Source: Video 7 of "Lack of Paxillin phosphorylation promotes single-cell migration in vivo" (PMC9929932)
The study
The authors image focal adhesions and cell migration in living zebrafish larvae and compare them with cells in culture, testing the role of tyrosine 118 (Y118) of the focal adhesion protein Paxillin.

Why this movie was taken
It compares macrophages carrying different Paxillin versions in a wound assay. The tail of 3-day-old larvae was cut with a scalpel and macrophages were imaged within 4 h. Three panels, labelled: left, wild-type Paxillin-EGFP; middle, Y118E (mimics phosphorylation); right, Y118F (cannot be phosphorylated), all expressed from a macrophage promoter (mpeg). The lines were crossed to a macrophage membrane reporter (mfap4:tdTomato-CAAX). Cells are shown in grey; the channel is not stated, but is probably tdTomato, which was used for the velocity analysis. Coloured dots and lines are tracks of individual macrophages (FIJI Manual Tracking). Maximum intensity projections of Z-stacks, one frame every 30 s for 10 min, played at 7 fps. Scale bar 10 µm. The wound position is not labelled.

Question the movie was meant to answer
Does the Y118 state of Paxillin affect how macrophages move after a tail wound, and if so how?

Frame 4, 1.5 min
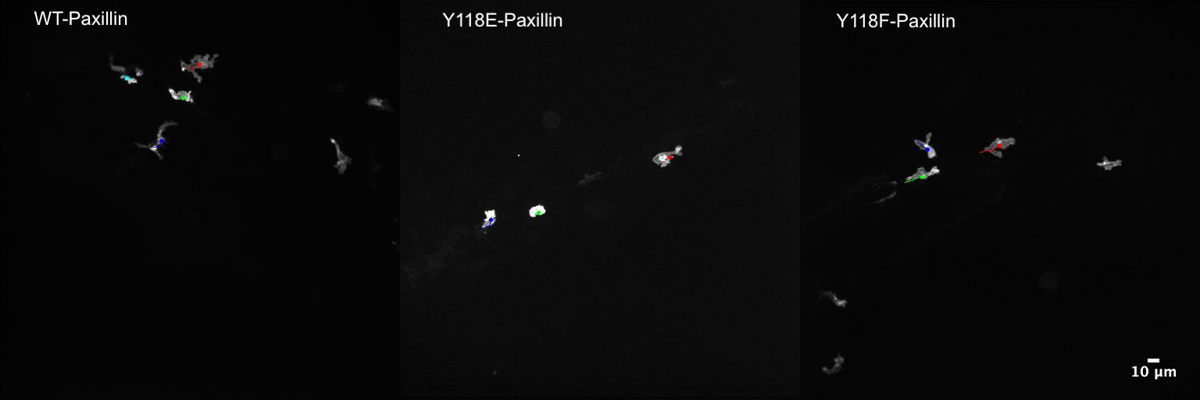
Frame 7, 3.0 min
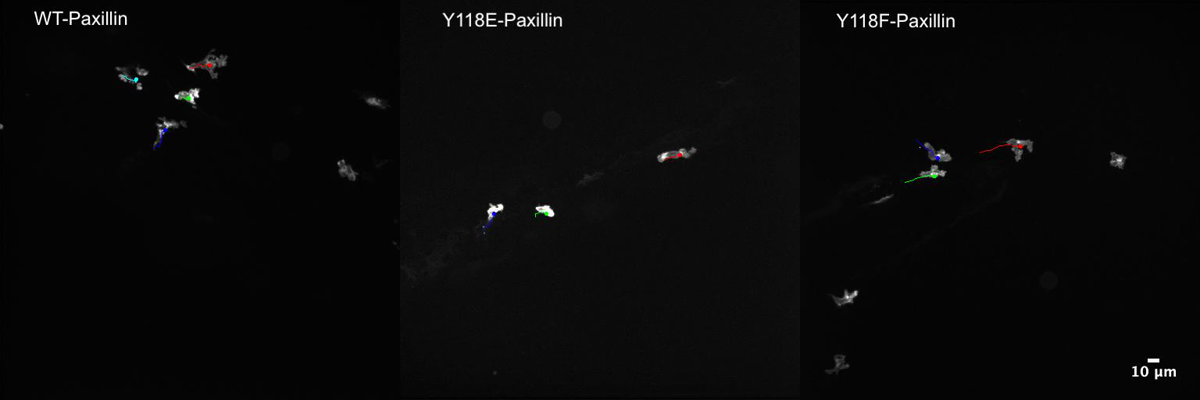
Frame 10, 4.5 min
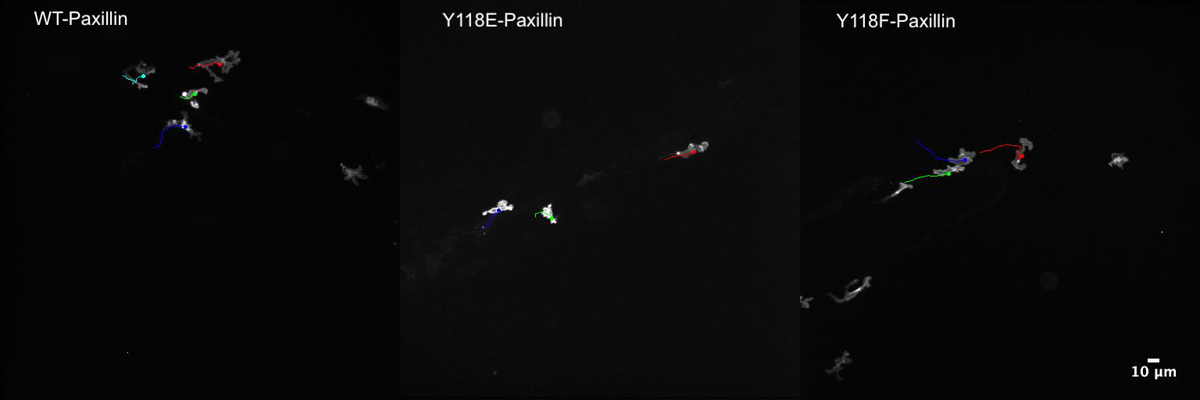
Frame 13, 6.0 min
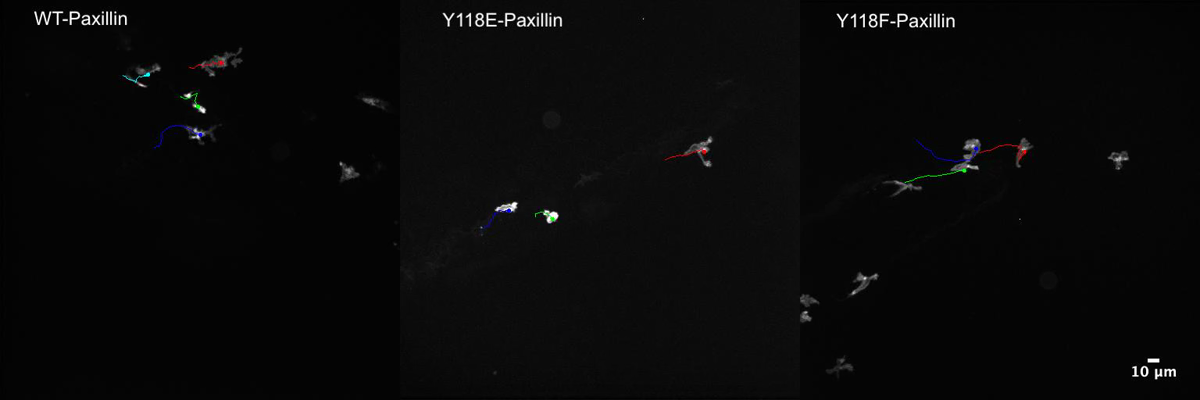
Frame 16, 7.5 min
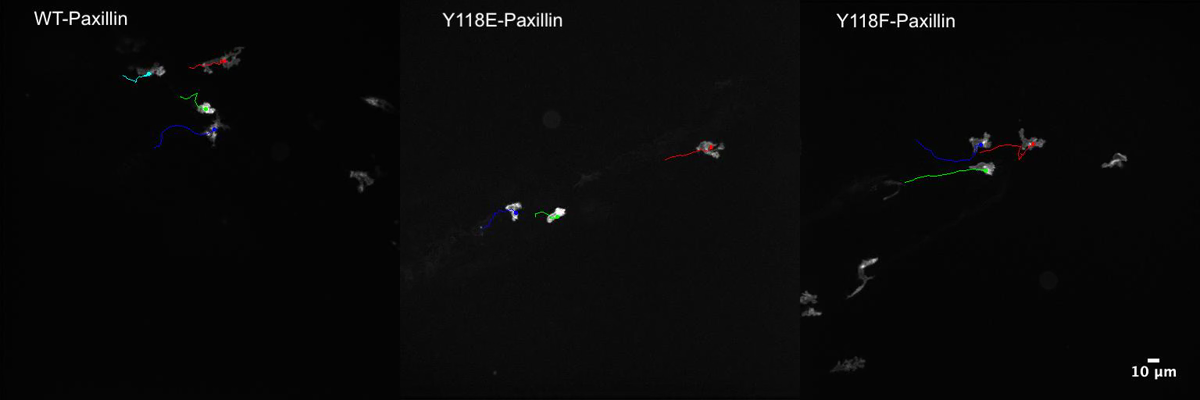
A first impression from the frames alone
A thin macrophage wraps a tissue tip, advances, falls back to the same contour and advances again. Seen: a hairpin is exposed at about 1.0 min as the crawling cell leaves. It becomes a strand by 3.0 min and brightens into a forked, Y-shaped cell at 4.5 to 6.0 min. It returns to a dim hairpin around the same tip at 7.5 to 8.0 min, then rebuilds a front by 9.0 to 10.0 min. Inference: a macrophage anchored along a tissue edge probes repeatedly without letting go, a tethered sentinel-like behaviour unlike its migrating neighbours. A motile fragment shed by the first cell is a less likely but more novel alternative. Movement in depth could account for part of the brightening and fading.

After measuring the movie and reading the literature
Macrophage seems to probe and retreat around tip
In one wounded zebrafish tail, one untracked macrophage stays at a rounded tissue edge and its visible front goes out about 20 µm toward the wound, comes back to the same curved outline and starts out again, although movement in depth could account for part or even most of this.

What could not be tested comes first: there is no Z-stack, tissue label, nuclear marker or longer film, so retraction cannot be fully separated from movement in depth, and function cannot be judged.

What is seen is one macrophage in the Y118F panel, untracked by the authors. As a brighter macrophage leaves a rounded tissue tip, a hairpin-shaped cell remains around the tip. It becomes a strand, forms a forked front beyond the tip, becomes a hairpin again and starts a second advance. The front reaches 20 µm past the hairpin apex at 6.0-6.5 min, is back near it at 7.5-8.5 min and reaches 15 µm at 9.5 min. The outward peaks hold at all five thresholds tried; the low point varies by several µm. The two hairpins match within about 1 µm, 6 min apart. Drift and bleaching do not explain this.

The count is 1 cell, one full cycle and part of another. I measured 12 other macrophages in the same way. Eight show at most 6.9 µm of out-and-back movement. Three WT cells show 9-13 µm and then advance again, so smaller retreats are ordinary and not tied to Y118F. One WT cell shows 20 µm as it fades. That last case goes against my reading, because fading alone may mimic a retreat, and the thin cell also fades as it retreats. Its signal changes 3.0-fold without a threshold and up to 50-fold at the strictest, and another Y118F cell changes 13-fold. I have therefore raised the depth rival to 25%.

The idea of a tethered sentinel holds only in part. The cell stays local, but each limb disappears at some time, another Y118F cell also stays in place, and a sentinel role is untested. A shed fragment is unlikely: only about 6,000 signal units were available at separation and the strand later shows about 13,800, though overlap could hide membrane.

The paper shows the cell in Fig. 4C without mention and plots only velocity, tracks and MSD. The nearest work opened shows Langerhans cells pausing at obstacles near skin wounds while their dendrites extend, retract and pass around the obstacle. What remains new is a larval-tail example with return to the same outline. The best reading, at about 60%, is a locally held macrophage probing past a tissue edge: real in projection, modest in interest.

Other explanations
1. Mainly movement through the imaged depth, or around the far side of the tissue: about 25% (raised from 12%). For: signal change 3.0- to 50-fold depending on threshold; WT red and the lower-left Y118F cell show large depth-like changes, and WT red an apparent 20 µm retreat; upper limb broader at 7.5-8.0 min, 3.6-3.7 versus 2.3-2.8 µm at 1.0-2.0 min. Against: the outward steps are continuous and branched; the front holds at +20 µm while signal drops from 13,765 to 9,163 (5.5-6.5 min). The width test is weak, because the lower limb also reached 3.6 µm once, when bright (4.5 min).

2. Motile fragment shed by the green cell: about 7%. For: the two touch at 0.5 min and separate at 1.0 min. Against: total signal in the region at 0 min is 29,647 and the part right of the tip at 1.0 min is 23,468 (threshold 25), leaving about 6,000, yet the strand later shows 13,847. The budget assumes linear display and no hidden membrane; overlap in a maximum projection can hide signal, so it does not exclude this.

3. Two cells, one each side of the tip: about 6%. For: limbs come and go independently. Against: one arc at 1.0 min and one Y at 5.5-7.0 min.

4. Drift, bleaching, overlay or repeated frames: under 2%.

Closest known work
Nearest: PMC12516128 (opened, passages). Langerhans cell bodies pause on the way to skin wounds while dendrites extend and retract, and protrusions pass an obstacle before one side is chosen. Same: held body, probing front, obstacle, wound. Differs: adult skin explant, keratinocyte obstacle, dendritic cell shape. Left as new: only a larval-tail example with a return to the same outline around a tissue tip.

PMC8115330 (opened, passages): zebrafish macrophages switch among four shapes in vivo. Same: strand and branched forms. Differs: no out-and-back cycle in passages read.

PMC4073276 (opened, passages): macrophages outside an infected notochord extend protrusions and do not enter; neutrophils crawl forward and backward. Differs: infection; tissue here unidentified.

PMC7604347 (opened, passages): leukocytes migrate on vessel surfaces after injury. Differs: directed travel.

PMC7917198 (opened, passages): macrophages within 200 µm of a tail wound have lower speed, net displacement and meandering index. Differs: centroid tracks.

PMC6413720 (opened, passages): peripheral and CHT macrophages differ in speed. Differs: no protrusion cycles in passages read.

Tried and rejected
Drift, bleaching and overlay as the cause. A permanent tether, since both limbs vanish. The claim that signal stability of neighbours separates this cell: withdrawn after a check (13- and 26-fold changes elsewhere). The claim that no other cell goes out and back: replaced by the counts of a check. A single 7.4-fold value: replaced by a range. Failed runs: a check (attribute error), a check (empty region), a check (WT and Y118E seed positions wrong; corrected). Y118F green and blue cells could be followed unmerged for only 5 frames and are not counted. The movie is 8-bit with unknown display scaling, so signal ratios are approximate.

